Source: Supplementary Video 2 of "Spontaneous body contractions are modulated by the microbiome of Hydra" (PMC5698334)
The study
The authors film single, undisturbed, light-adapted Hydra vulgaris AEP polyps, with their normal bacteria, made germ-free with antibiotics, or recolonized, and measure spontaneous changes in body shape.

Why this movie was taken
It illustrates the image analysis. One polyp was filmed through a binocular microscope under dim white light at 18 °C, one frame every 3 s. A label in the opening frame reads 13 min, 20 frames/min, played at 65x. There is no fluorescent marker. The opening frame shows the original colour image on black; the closing frame shows it converted to a black silhouette on white, above a graph of 'Stretching (RoG)' against time in seconds. RoG, radius of gyration, is the average distance from the silhouette's edges to its geometric centre: larger means more stretched. The paper standardizes RoG as z-scores within each polyp, so values can be negative. Whether this polyp is control or germ-free is not stated; no scale is given. The closing silhouette matches the opening pose, so the sequence may be replayed.

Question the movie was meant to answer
How does the polyp's shape change over time, and how can this be measured from its silhouette?

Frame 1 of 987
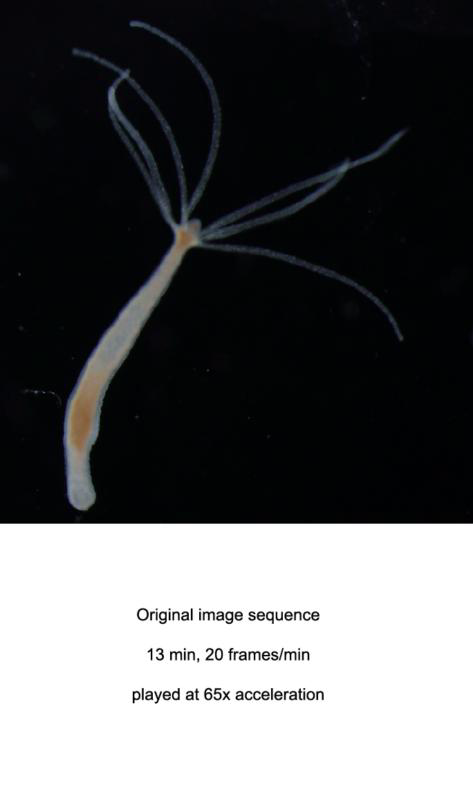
This Hydra polyp is a water-filled tube of two epithelial layers, with a mouth cone ringed by tentacles at one end and an adhesive foot at the other. The epithelial cells are also its muscle. In Hydra generally, ectodermal cells carry contractile fibres along the body axis and endodermal cells carry them around it, on either side of an elastic matrix, the mesoglea. Shortening the lengthwise fibres pulls the animal into a compact body; the circular fibres, working against the enclosed fluid, help lengthen it again. A diffuse nerve net coordinates these movements, and its pacemakers trigger contraction bursts without any stimulus. The study asks whether the resident bacteria alter that spontaneous rhythm, so the polyp is left undisturbed and its shape is followed through the radius of gyration of its silhouette.

At this moment the polyp is elongated, with its lengthwise muscle evidently largely relaxed: the column is long, slender and gently bent, and about six or seven thin tentacles fan far out from the mouth, as they do in a polyp ready to catch prey. The denser patch in the lower column is probably food residue or pigmented material in the endoderm or gut. One frame cannot show whether the body is still lengthening or holding.

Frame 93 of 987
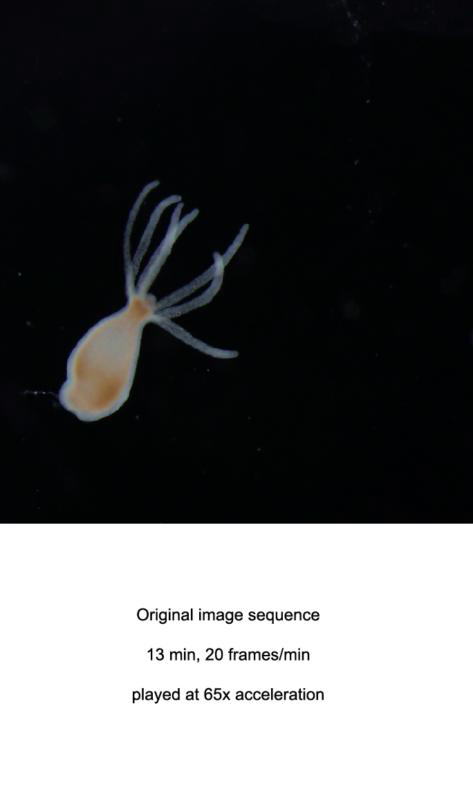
The polyp has cycled from long to compact to long, and is now compact again. From the opening pose its column shortened and thickened into a near-sphere about 30% of its starting length, stretched back into a slender tube, then drew in to the present pear shape, still narrow just below the mouth. The last collapse came in two steps: the column first shortened by about 15% and re-extended within some 20 s, then shortened fully. Such coordinated shortening, with no visible stimulus, fits a spontaneous contraction burst: in other Hydra recordings, one set of nerve-net neurons fires with the bursts and the ectodermal muscle is activated, shortening its lengthwise fibres [PMC7452734]. The first, incomplete step may be a weaker pulse of the same drive. Widening as it shortens shows the enclosed fluid acting as a hydrostatic skeleton; re-lengthening probably combines relaxation, mesoglea recoil and circular-muscle squeeze.

The tentacles run ahead of the body. Most shortened and thickened while the column was still long, and in the first recovery they lengthened again while it was still a ball.

The foot end was drawn toward the head and, on re-extension, bent to the side, about a third of a body length from its original place, so its attachment was probably loose. The radius of gyration should fall, rise and fall again, with tentacle length contributing as well as the column.

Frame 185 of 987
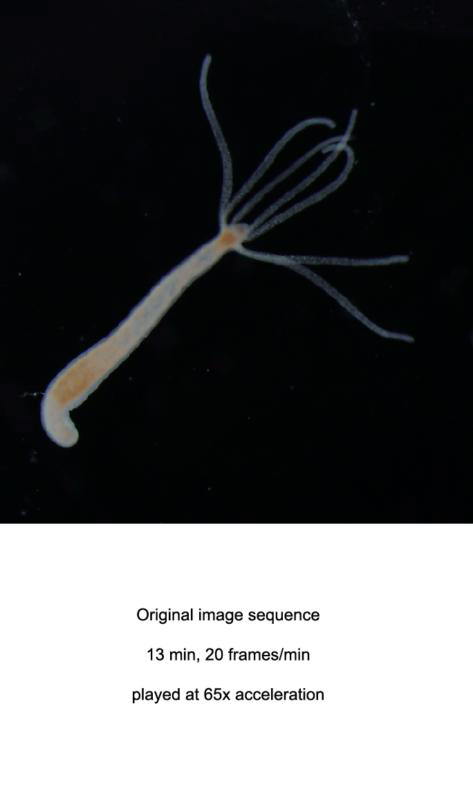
The polyp keeps cycling without visible provocation: its column rounds up, stretches into a long tube, collapses into a ball and is now slender again. Repeated full shortening fits a recurring nerve-net pacemaker, though the film shows only the muscle's output.

The tentacles keep running ahead of the column in recovery. In the first rounding they were short and thick at first, then lengthened and thinned while the body was still a ball; in the second they shrank further, to thick stubs, and were again long before the body had begun to elongate. Several tentacles also shortened and thickened during each re-extension while the column went on lengthening, with no body contraction. Tentacle muscle is therefore probably partly separately controlled, and the radius of gyration mixes both: a round body with long tentacles scores higher than a fully contracted polyp.

During the latest recovery the upper column narrowed while the lower part still bulged, so relaxation or circular squeeze probably differs along the body, with fluid held toward the foot. The foot end, pulled in each time, now hooks the other way, supporting weak attachment.

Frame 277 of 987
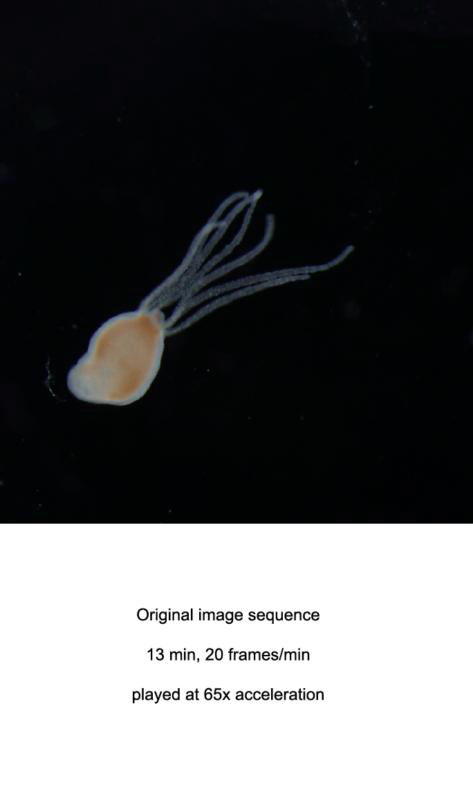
The polyp completes one full contraction cycle and is now near the end of the next contraction, its column about as short as it gets. The column shortened to a pear and then a ball, re-extended into a long tube, and is rounded again. Before this last collapse it shortened by about a fifth with most tentacles drawn in, and only partly recovered. The repetition strengthens the case for an internally driven rhythm, and the incomplete step suggests the drive can come in pulses of different strength.

The tentacles recover on a different schedule. In both full contractions they shortened to thick stubs, then lengthened while the column was still at or approaching its shortest; now they are long and thin around a compact body. They did not always shorten first, though: as both full collapses began, the column drew in while several tentacles were still long. Their muscle therefore probably relaxes sooner. Fluid pushed from the shrinking gastric cavity into the hollow tentacles might help extend them.

The pigmented material spreads through the rounded body and gathers in the lower column on extension, as expected if it lies in the endoderm or gut.

The head makes about twice the excursion of the foot end, but the foot end also moves out on extension and in on contraction, and its hook flips sides. Nothing here shows a firmly anchored foot.

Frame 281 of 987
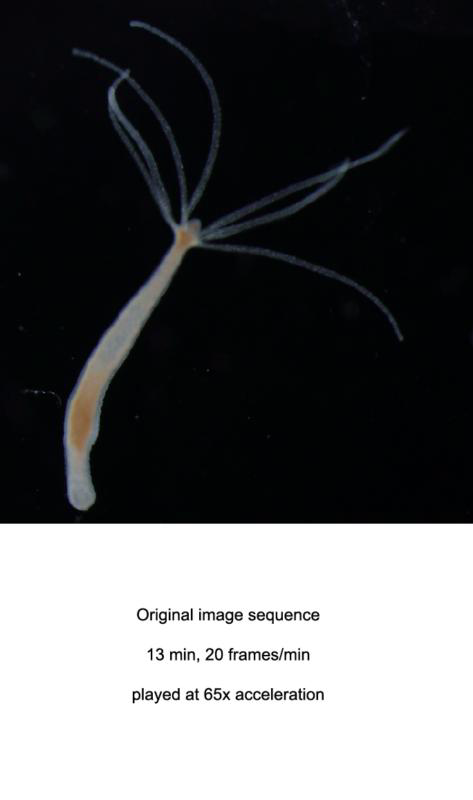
The polyp is only starting to recover from its contraction; the leap to a long, slender tube is almost certainly the recording starting over, not behaviour. Its column, tentacles and surroundings switch within a single frame to the opening pose, at about the point where 13 min of footage should run out. Hydra lengthens gradually by relaxation and fluid redistribution, so this step says nothing about muscle speed.

Just before the break, the rounded column lengthens slightly, narrows toward the head and pushes its foot end outward, while the tentacles spread a little. This fits lengthwise fibres beginning to relax, probably helped by circular squeeze.

Set beside the starting pose, the foot end finishes well displaced toward the head's original side, in keeping with some loosening or sliding of the foot. Any cycles seen from here are probably repeats, not new evidence for the rhythm.

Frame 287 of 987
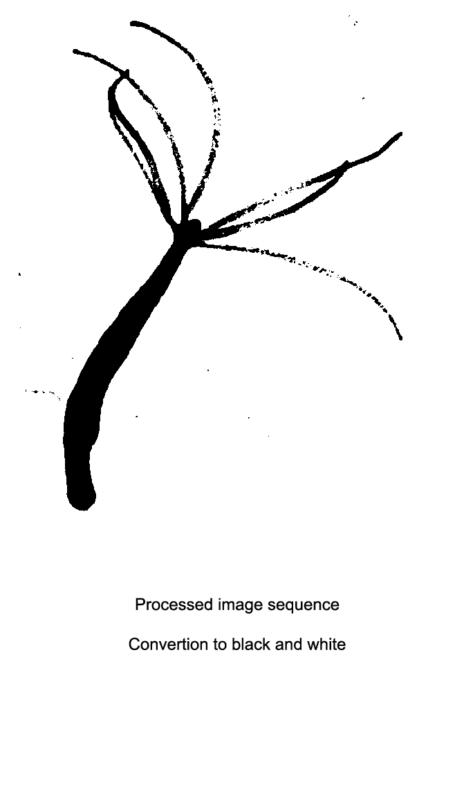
The polyp itself has not moved: the same extended pose, column bend and tentacle arrangement now appear as a silhouette. This confirms that the sequence has restarted, so the contractions that follow should be the same ones, not further evidence for a rhythm.

The silhouette keeps the outcome of muscle activity, namely how far the column and tentacles reach, but discards the tissue layers and the pigmented material in the lower column. Shape alone will therefore not separate ectodermal shortening from endodermal squeeze or fluid movement.

The column is solid, but several tentacles break into dots along their length. Extended tentacles are thin, stretched epithelial tubes that probably scatter too little light to pass the threshold everywhere; shortened, thicker ones should register more completely. Tentacle weight in the radius of gyration may thus depend partly on their contraction state, adding to the column–tentacle mixing noted earlier. The large swings of the column should still dominate.

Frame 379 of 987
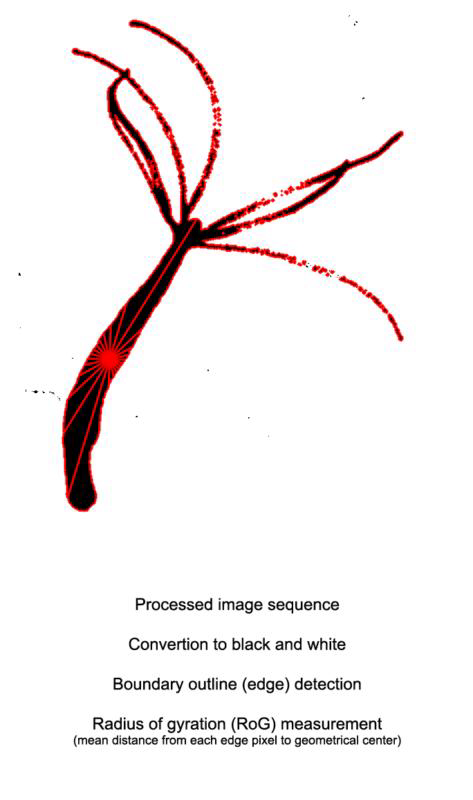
The polyp makes no movement here. The same extended pose is held while its boundary is traced and lines are drawn from its geometric centre, so nothing new is shown about its muscle or nerve net.

The centre falls about midway along the column, and the lines drawn reach only the column wall, mouth region and foot end. Part of the readout follows lengthwise muscle: as ectodermal fibres shorten and fluid rounds the body, head and foot edges should approach the centre, outweighing the outward bulge of the flanks.

The lines are only a schematic, however. The measure is defined on the frame as the mean distance from every edge pixel to the centre, and the traced edge follows the tentacles too. Long, thin tentacles carry much edge far from the centre, and broken stretches gain extra edge, so tentacle extension should move the radius of gyration strongly. My last note's claim that column swings should dominate was therefore too confident: the value reports the reach of the whole animal, not the column alone.

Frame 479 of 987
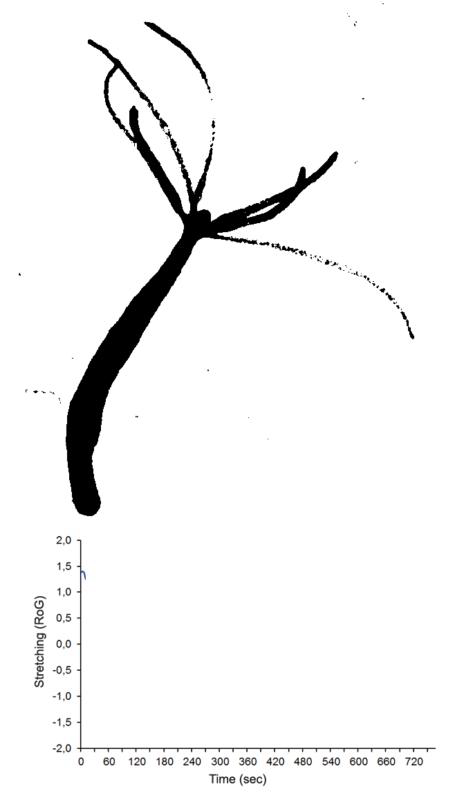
The polyp shortens some of its tentacles before its column. Within roughly the first 10 s of trace, one tentacle draws its tip back from a neighbour it had overlapped, and the pair on the opposite side shortens and thickens. The others stay long and thin, and the column holds its length or lengthens slightly. The lengthwise ectodermal fibres in those tentacles have probably contracted under local control. Tentacles in other Hydra recordings show their own activity, as tentacle pulses, when the body is quiet [PMC8324302], though this could also be the lead-in to a whole-body contraction.

RoG starts near 1.4, well above this polyp's own average, and slips to about 1.25 without column shortening, as expected if tentacle edges count fully. Thickened tentacles also fill in, losing scattered distant edge points, which may add to the fall.

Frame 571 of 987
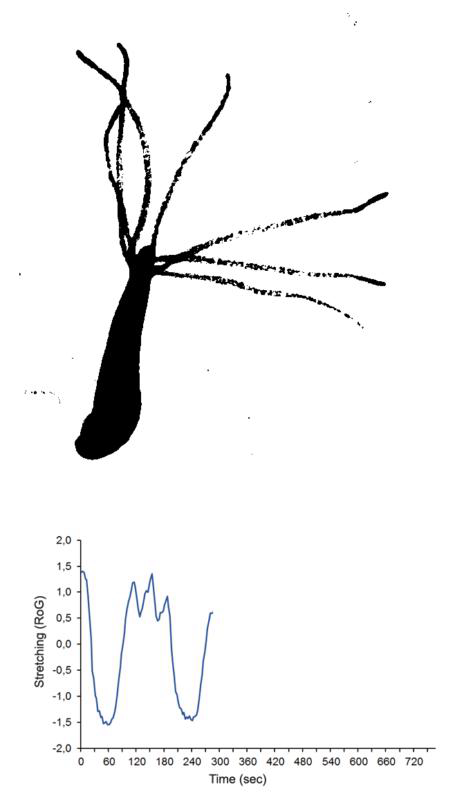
The polyp runs two complete shorten-and-hold episodes about 3 min apart. Because this is the replayed footage, it adds timing rather than new evidence for a rhythm. In each, RoG falls from well above average to about -1.5 as body and tentacles draw in, stays low for roughly 30 s, then recovers over about 30–40 s. Sustained pacemaker firing probably holds the lengthwise ectodermal fibres short until they relax.

The tentacles again lead. Before the second collapse most are already short and thick while the column is still long, so last note's tentacle shortening looks more like a lead-in to whole-body contraction than an isolated local event. They also re-lengthen while the column is still at its shortest, so RoG starts to rise before the body does; now all are long and thin around a half-extended, bottom-heavy column.

Tentacles therefore weigh heavily in RoG. It is about 0.6 now, close to its value just before the collapse, when the column was about a third longer but the tentacles shorter. The smaller dips between the troughs have two sources: near 135 s several tentacles shorten while the column keeps lengthening, but near 165 s the column itself shortens by about 15% and re-extends, an incomplete body contraction.

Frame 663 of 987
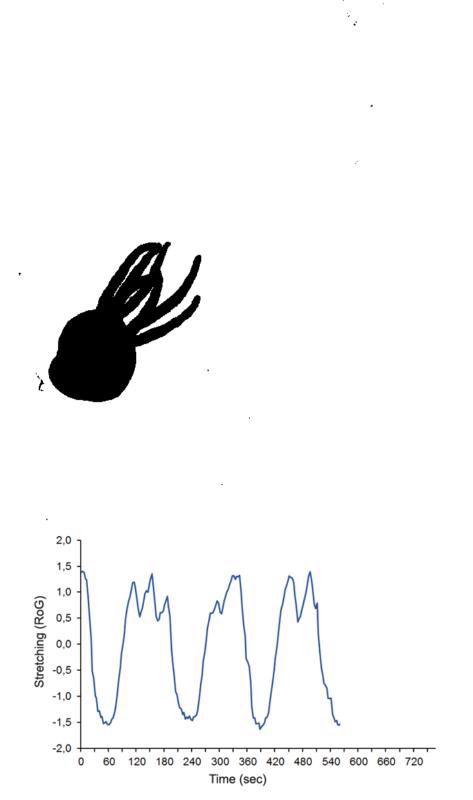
The polyp completes a third full contraction and is now at the bottom of a fourth, rounded into a ball with thickened tentacles. RoG troughs near 60, 235, 390 and 560 s put the episodes about 2.5–3 min apart, a fairly regular pace that fits an internal pacemaker, though four cycles are few. The last two falls show shoulders, most clearly near -1.0 in the fourth. Hydra contraction bursts are known to consist of successive pulses, so the ectodermal fibres may be shortening in steps, but 3 s sampling cannot resolve single pulses.

Around 470 s several tentacles are short and thick while the column stays long, and RoG dips to about 0.4 before rebounding to 1.4. This supports partial tentacle contraction as the cause of the dips, and shows it need not lead directly into a body contraction, as my last note leaned toward. Tentacle weight shows again: an egg-shaped body with long tentacles scores about 0, while a much longer column with shortened tentacles scores about -0.4.

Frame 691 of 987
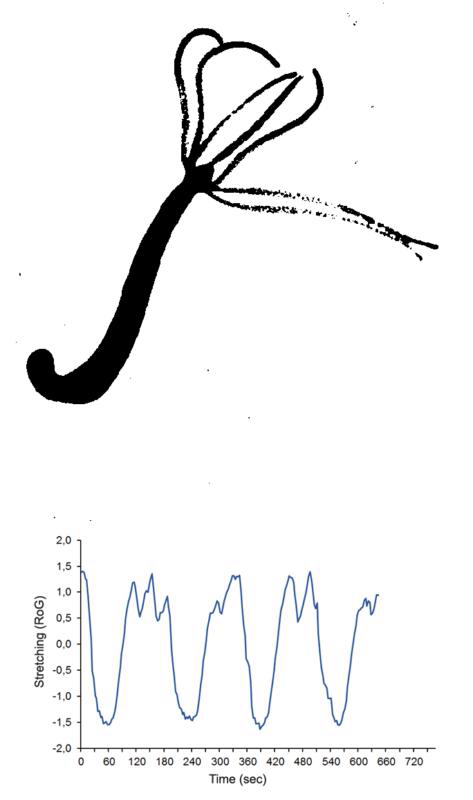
The polyp relaxes out of its fourth contraction, with the tentacles leading and the column re-extending from the head end. The tentacles lengthen first, roughly doubling their reach while the body is still a ball at its shortest; then the upper column narrows above a wide base, and slimming spreads footward until the column is a tube. Lengthwise fibres probably release, and circular muscle probably squeezes, earlier near the head, shifting fluid toward the foot. Because the tentacles lengthen before the body does, fluid held under pressure in the contracted gastric cavity could help push them out, as I suggested earlier, but earlier relaxation of their own muscle would look the same.

RoG climbs from about -1.5 to 0.6 in roughly 45 s, then more slowly; its first part reflects tentacles more than body. Near 630 s it dips from about 0.85 to 0.6: several tentacles shorten and thicken, but two on one side stay long and thin and the column keeps lengthening. The shortened tentacles then re-extend and RoG reaches about 0.95. Contraction can therefore be confined to some tentacles, probably under local nerve control, even while the body muscle relaxes.

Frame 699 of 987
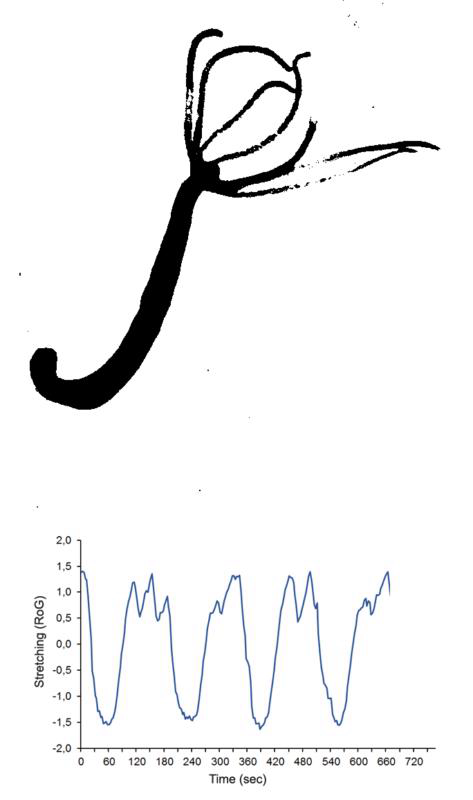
The polyp keeps its body long while its tentacles contract and relax out of step. The column straightens and slims slightly, so its lengthwise fibres stay largely relaxed, and the wide-based recovery shape has gone. Three central tentacles first shorten and thicken, then lengthen and thin within tens of seconds. Judged by their order around the mouth, two neighbours that had stayed long then draw in, one becoming thick. This staggered pattern suggests contraction controlled tentacle by tentacle, perhaps through local nerve circuits, rather than one head-wide command.

RoG climbs from about 0.95 to 1.4 even while the central tentacles are short, then drops to about 0.95 by roughly 670 s. The rise goes with a far-reaching pair on one side, whose broken outline probably adds distant edge. So my earlier reading that shortened tentacles lower RoG needs qualifying: which tentacles shorten, and how completely the others register, matters too. The late fall is not column shortening, and cannot yet be called a lead-in to a fifth contraction.

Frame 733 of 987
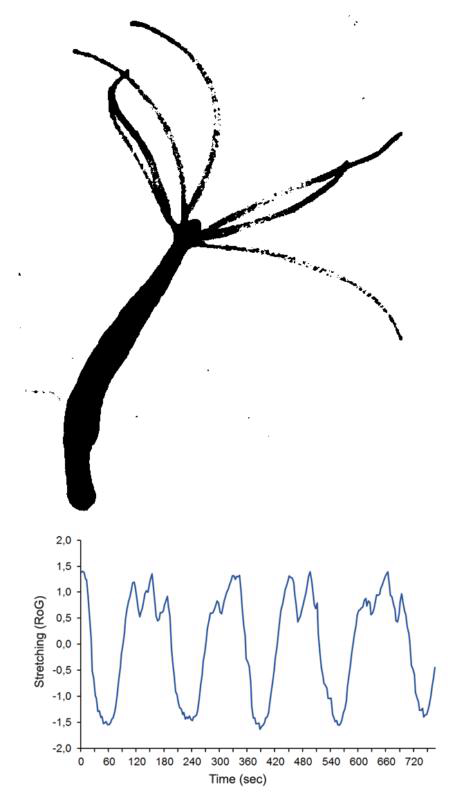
The polyp makes a fifth full contraction, preceded by a partial one. Most tentacles shorten and thicken and the column shortens by about a fifth, taking RoG to about 0.45. The tentacles then re-extend more than the column does (RoG about 0.95) before the body collapses into a pear and then a ball within roughly 45 s. The late fall I left open was therefore a brief, incomplete contraction just before the main one, perhaps an early pulse of pacemaker activity. In the main collapse the column leads: it loses about 40% of its length while several tentacles are still long, so tentacle shortening is not a fixed trigger for the body.

RoG bottoms near -1.4 at about 740 s. Intervals between troughs are about 150–185 s, which strengthens the case for a regular pacemaker within this single polyp.

The bundled tentacles then lengthen around a body that is still rounding. Their muscle evidently relaxes first, and fluid displaced from the body could still contribute. Early RoG recovery thus partly reflects tentacles.

The long, slender form now is the opening pose again: RoG reads only about -0.5, so this is another restart rather than sudden relaxation.

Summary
A Hydra polyp changes shape by using its two epithelial layers as muscle around a fluid-filled cavity. In other Hydra work, one set of nerve-net neurons fires with contraction bursts and ectodermal muscle activity rises with it, its lengthwise fibres shortening the body [PMC7452734]. Re-extension probably combines relaxation, mesoglea recoil and endodermal circular squeeze. This film shows the mechanical output, not the firing.

The polyp began long and slender, then contracted fully and without visible provocation five times in 13 min. The RoG trace bottoms near 60, 240, 390, 560 and 745 s, at about -1.4 to -1.6, and returns between troughs to peaks of about 1.2–1.4. Each time the column widened into a pear or ball, about a third of its extended length, as a hydrostatic skeleton should. In all five contractions the tentacles re-lengthened while the column was still at or near its shortest. They shortened clearly before the column in the first two contractions, but the fourth and fifth collapses began with several still long. In the four complete recoveries the column slimmed from head toward foot. The smaller RoG dips are of two kinds: near 130, 300, 470 and 630 s some tentacles shortened while the column kept lengthening; near 165 and 685 s the column itself shortened by 15–20% and then partly or fully re-extended. The footage ends in early re-extension; the silhouette sequence replays the same behaviour and returns to the opening pose at the end.

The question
The polyp alternates between extension and full contraction every 150–185 s, and its silhouette captures this clearly. Frames 1 and 277 contrast the long body with a rounded one; frame 379 shows the edge tracing and geometric centre; frame 663 pairs a ball-shaped body with a RoG trough; frame 733 shows the complete trace. The closing frames mark how behaviour is read from it: five full contractions at the troughs, the interval between them, contractile capacity as trough-to-peak height, and stretching capacity as the maximum.

As a measure of whole-animal stretching, the answer is clear. As a readout of body-column muscle it is partial, because every edge pixel counts, so tentacle length and broken tentacle outlines also shift RoG. The RoG minimum can come several seconds before the column is shortest. One polyp of unstated bacterial status cannot show whether bacteria affect the rhythm. Its pace, about 21 contractions per hour if sustained, is well above the 7–10 per hour reported for undisturbed polyps [PMC3882753], so this short clip should not be taken as a typical rate. Elsewhere, raised rates were transient, in polyps recently moved or stressed [PMC10396340]; whether that applies here is unknown.

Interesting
1. The tentacles follow their own schedule. They re-lengthen before the body in every contraction, sometimes shorten individually, and some shorten about 65–80 s after each of the first four troughs while the column extends. This could mean local nerve circuits coupled loosely to the body pacemaker: the contraction-burst circuit does not extend into the tentacles and a separate peptide-expressing neuron subset lies there [PMC8144215], and tentacle pulses are known as separate events [PMC8324302]. I am confident of the timing, less so of the cause. Calcium imaging of neurons and both muscle layers, with column and tentacles segmented separately, would test it.

2. The column re-extends from the head downward in every complete recovery, its wide base slimming last. Regional relaxation, circular squeeze or passive fluid redistribution could explain this; I am confident of the pattern. Layer-specific calcium reporters with width measured along the axis would help separate them.

3. Partial body contractions occur between full ones, each shortly before a full one (the second and the fifth). They might be weak early pacemaker pulses; this is tentative, with two cases sampled every 3 s. Faster filming with electrical or calcium recording in many polyps, including germ-free ones, could tell.

